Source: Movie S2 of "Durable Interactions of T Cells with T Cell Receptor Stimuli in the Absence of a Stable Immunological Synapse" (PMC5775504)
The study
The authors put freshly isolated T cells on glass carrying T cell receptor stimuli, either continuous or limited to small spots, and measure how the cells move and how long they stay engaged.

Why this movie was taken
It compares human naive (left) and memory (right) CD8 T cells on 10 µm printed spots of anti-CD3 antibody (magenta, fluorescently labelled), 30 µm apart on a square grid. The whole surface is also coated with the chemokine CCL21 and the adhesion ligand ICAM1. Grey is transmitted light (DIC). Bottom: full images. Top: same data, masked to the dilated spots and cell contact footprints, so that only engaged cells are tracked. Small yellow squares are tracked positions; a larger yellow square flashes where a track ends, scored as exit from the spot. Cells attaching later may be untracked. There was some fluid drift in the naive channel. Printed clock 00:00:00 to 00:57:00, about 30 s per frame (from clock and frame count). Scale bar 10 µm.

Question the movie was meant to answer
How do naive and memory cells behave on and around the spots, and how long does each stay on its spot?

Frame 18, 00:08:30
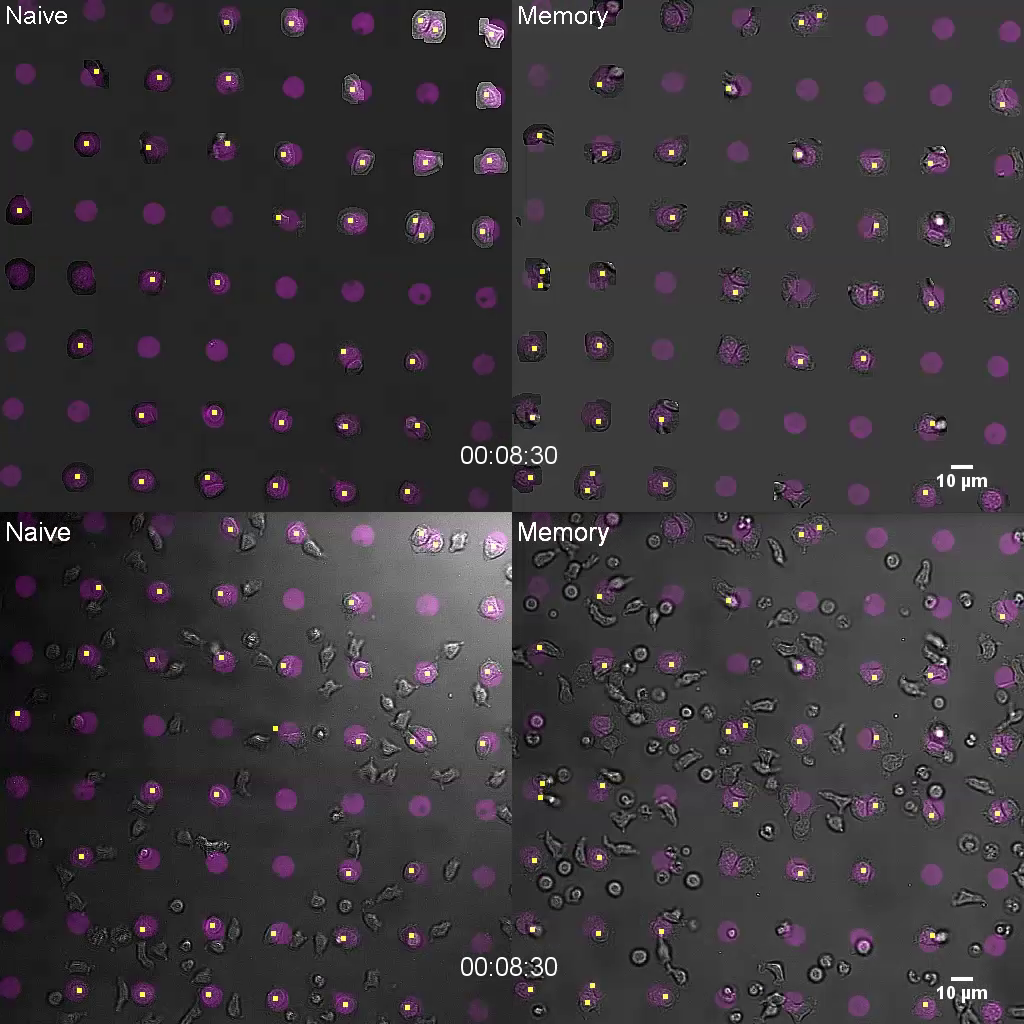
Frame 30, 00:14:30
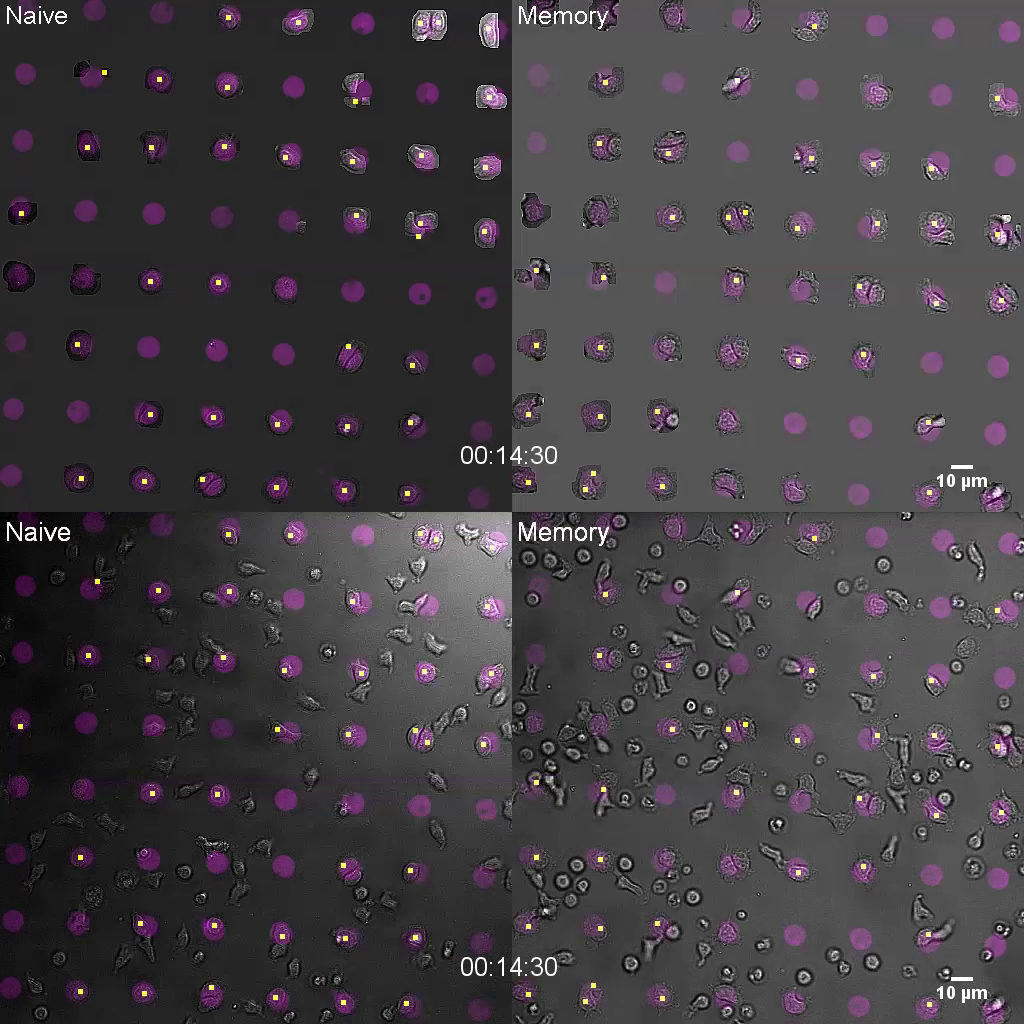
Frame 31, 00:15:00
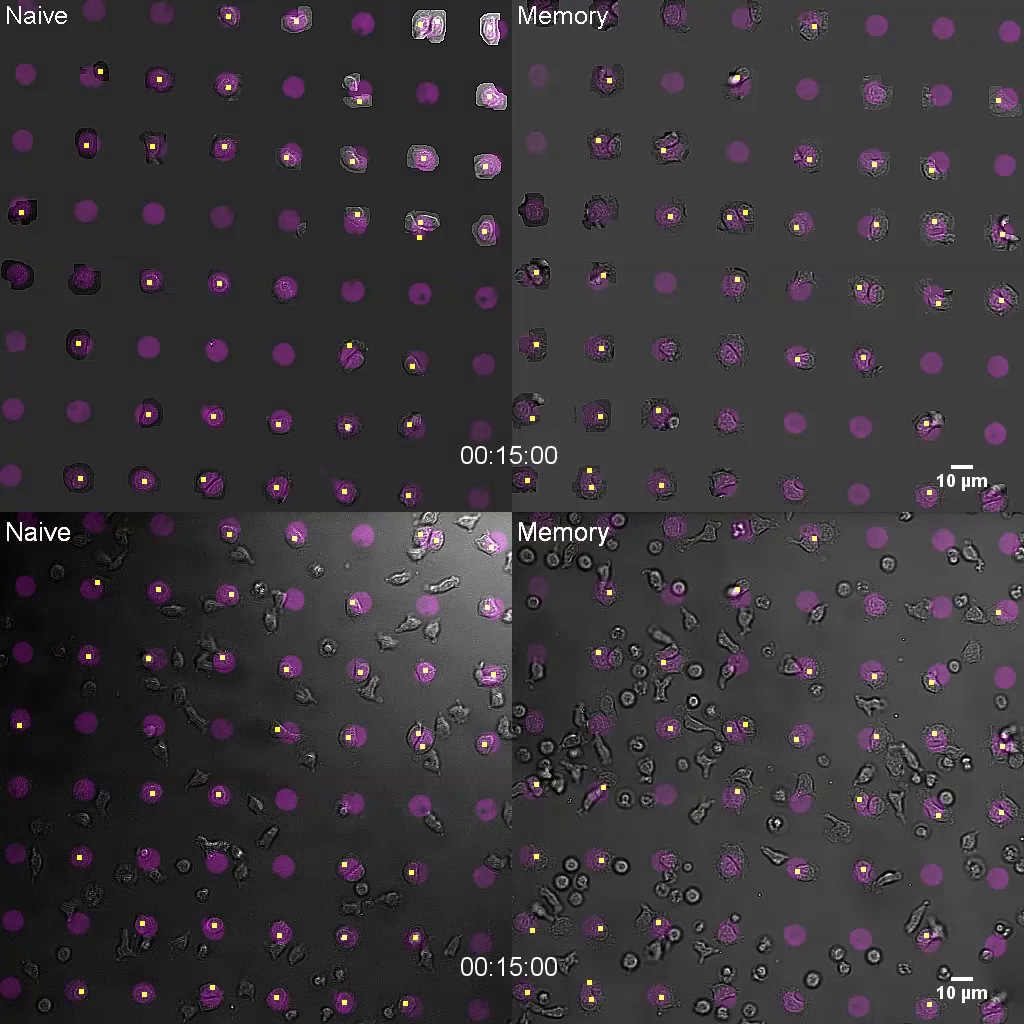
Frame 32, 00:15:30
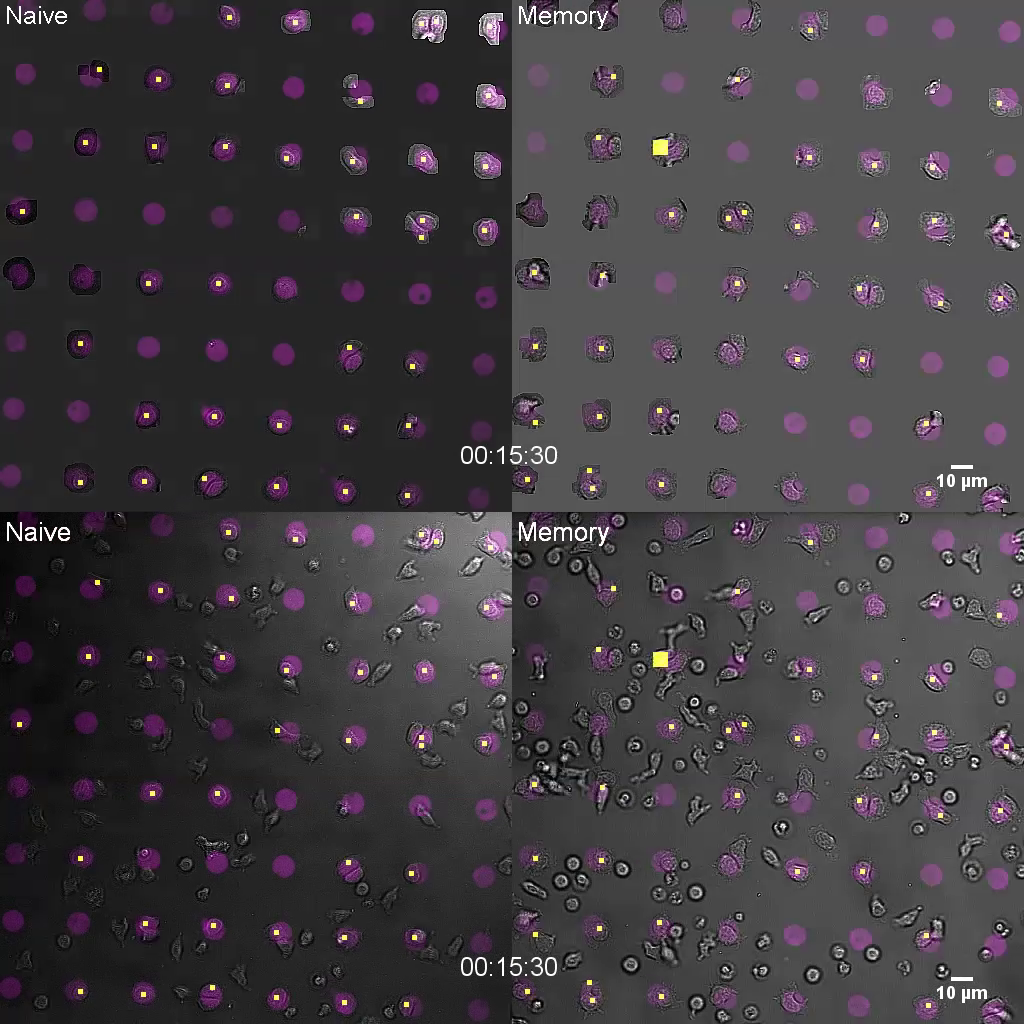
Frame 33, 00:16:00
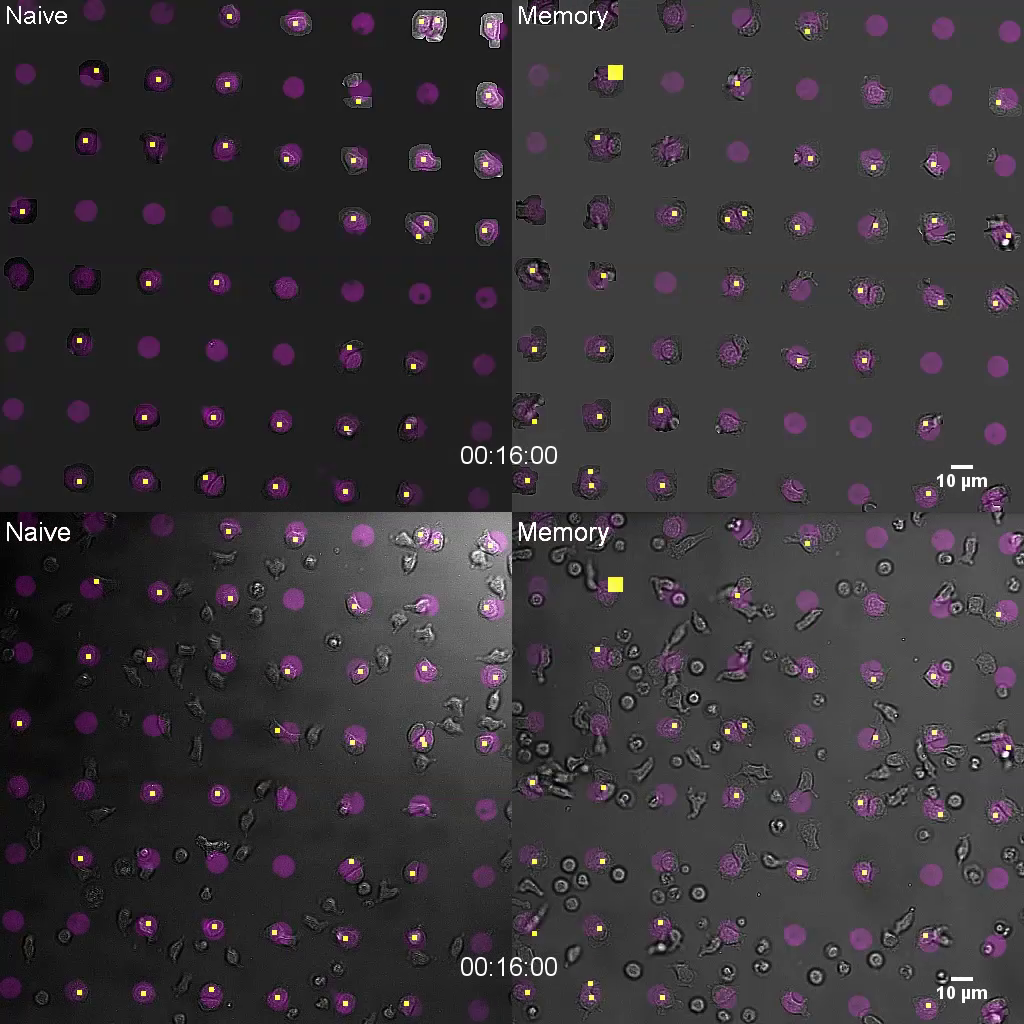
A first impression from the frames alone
Newcomers replace naive residents, so some naive exits look like takeovers. Seen: on the row 6 spot a centred cell is joined at about 8:00 by a second contact. The tracked cell then sits at the upper or left rim and exits at 18:30, while the newcomer holds the antibody to the end. On the row 3 spot a resident narrows at the upper rim, a spread cell covers the antibody by about 32:00, and the resident exits at 37:30. The 23:30 exit also leaves a partner. So three of six masked naive exits leave the antibody held by another cell. Inference: naive dwell time may be limited partly by competition rather than by loss of the stop signal. The order differs: one resident was displaced after arrival, while the other was already at the rim. Denser memory cells could then exit more often for the same reason.

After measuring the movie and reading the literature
Three apparent naive-cell takeovers; one remains possible
Of three apparent takeovers of antibody spots by newly arrived naive T cells, one cell never left, one was probably the newcomer mislabelled as the resident, and one may be real, while three of five residents joined by a newcomer simply shared the spot to the end.

The first reader proposed that some naive T cells leave an antibody spot because a newcomer takes it. The decisive test, exit rate before and after newcomer arrival, cannot be run usefully: this movie has six flagged naive exits and I could follow five residents joined by a lasting newcomer. The general claim stays open; the three cited events can be examined.

After three of six flagged exits another cell is on the spot. The naive unmasked view lags the masked view by ten frames, so the two must be realigned.

At frame 48 the flagged cell does not leave: two cells stay in every frame to 69 and in all sampled frames to the end. On the row 6 spot a crawling cell arrives, and within two frames the marker passes from the compact resident to a flat cell on the arrival side. A compact cell holds the spot to the end. A label switch is the likely account, but identity is inferred; template matching failed, and the authors count only one wrong naive exit in six. On the row 3 spot the resident had retreated to the rim before a newcomer spread over the antibody, yet its last outward step coincides with that spreading. Vacancy filling and a push both fit.

A survey of all 37 spots that began with tracked naive cells, sampled every three minutes, gives context. Of five residents joined by a lasting newcomer, three share to the end, for about 51, 33 and 11 minutes, one leaves, and one is the suspected switch. Two spots hold pairs throughout. Among thirty residents not joined, three flagged exits occurred. One of five against three of thirty excludes nothing.

One check went against my first reading. Nine of 33 surviving tracks strayed more than 4.9 µm from the spot centre, but five did so beside a spot-mate and another beside a passing cell. Neighbours may push cells outward without exit. That lone naive cells can sit off-centre rests on the paper's single-cell movie and its protrusion measurements.

The source paper already describes track-switching errors in this movie and memory cells jostling and competing for spots, and reports that the naive-memory difference survives crowding on larger spots. It does not, in what I read, relate exit to newcomer arrival. What remains is one candidate naive takeover, with cause untested.

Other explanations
1. Competition shortens naive dwell. For: row 3 timing; 1 of 5 against 3 of 30; neighbours coincide with rim excursions. Against: 3 of 5 joined residents stay; both starting pairs stay; 1 of 3 takeovers is false and 1 probably mislabelled. As a main limit: about 8%. As a modest contribution: about 30%, not testable here.

2. Row 6 is a true displacement. For: the published track; contrast can change on spreading. Against: step lengths, position and appearance. About 15-20%.

3. Row 3 was a push, not vacancy filling. For: step from 3.6 to 6.3 µm as the newcomer spreads. Against: the resident was at the rim before. About 40%.

4. Fluid drift. For: the authors report advection toward the top in the naive channel, the direction the row 3 resident moved. Against: they say durability is not affected, and 33 of 39 tracks reach the end. Main cause about 5%.

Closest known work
Nearest: PMC5775504, the source (opened in passages, Figures 3, 4 and S2). Same: jostling and competition on spots, false exits by track switching, a crowding comparison on 20 µm spots. New here: which naive events are false or suspect, 5 followed newcomer arrivals on 10 µm spots, and the panel offset.
PMC13269276 (opened in passages): agent model of T cells excluded from dendritic cells by limited capacity. Same: competition for access. Different: simulation, not displacement of engaged cells.
PMC4323926 (search opening only): TIAM tracking tool. PMC3954838 (search opening only): division on anti-CD3 spots. Neither opened.

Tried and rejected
Template matching for identity on row 6: locked onto the yellow marker; masked version ambiguous.
Brightness-ratio coverage of the row 3 spot: too noisy.
'Rim excursions are ordinary for lone cells', from 9 of 33 tracks: rejected after checking each, since most had a spot-mate or a touching cell.
Tracked-partner exit hazard: underpowered and blind to untracked newcomers.
Checks were cropped on wrong spots.
Dark rims as illumination at empty spots: rejected on row 3, where a spread cell is visible in the time-matched full view.

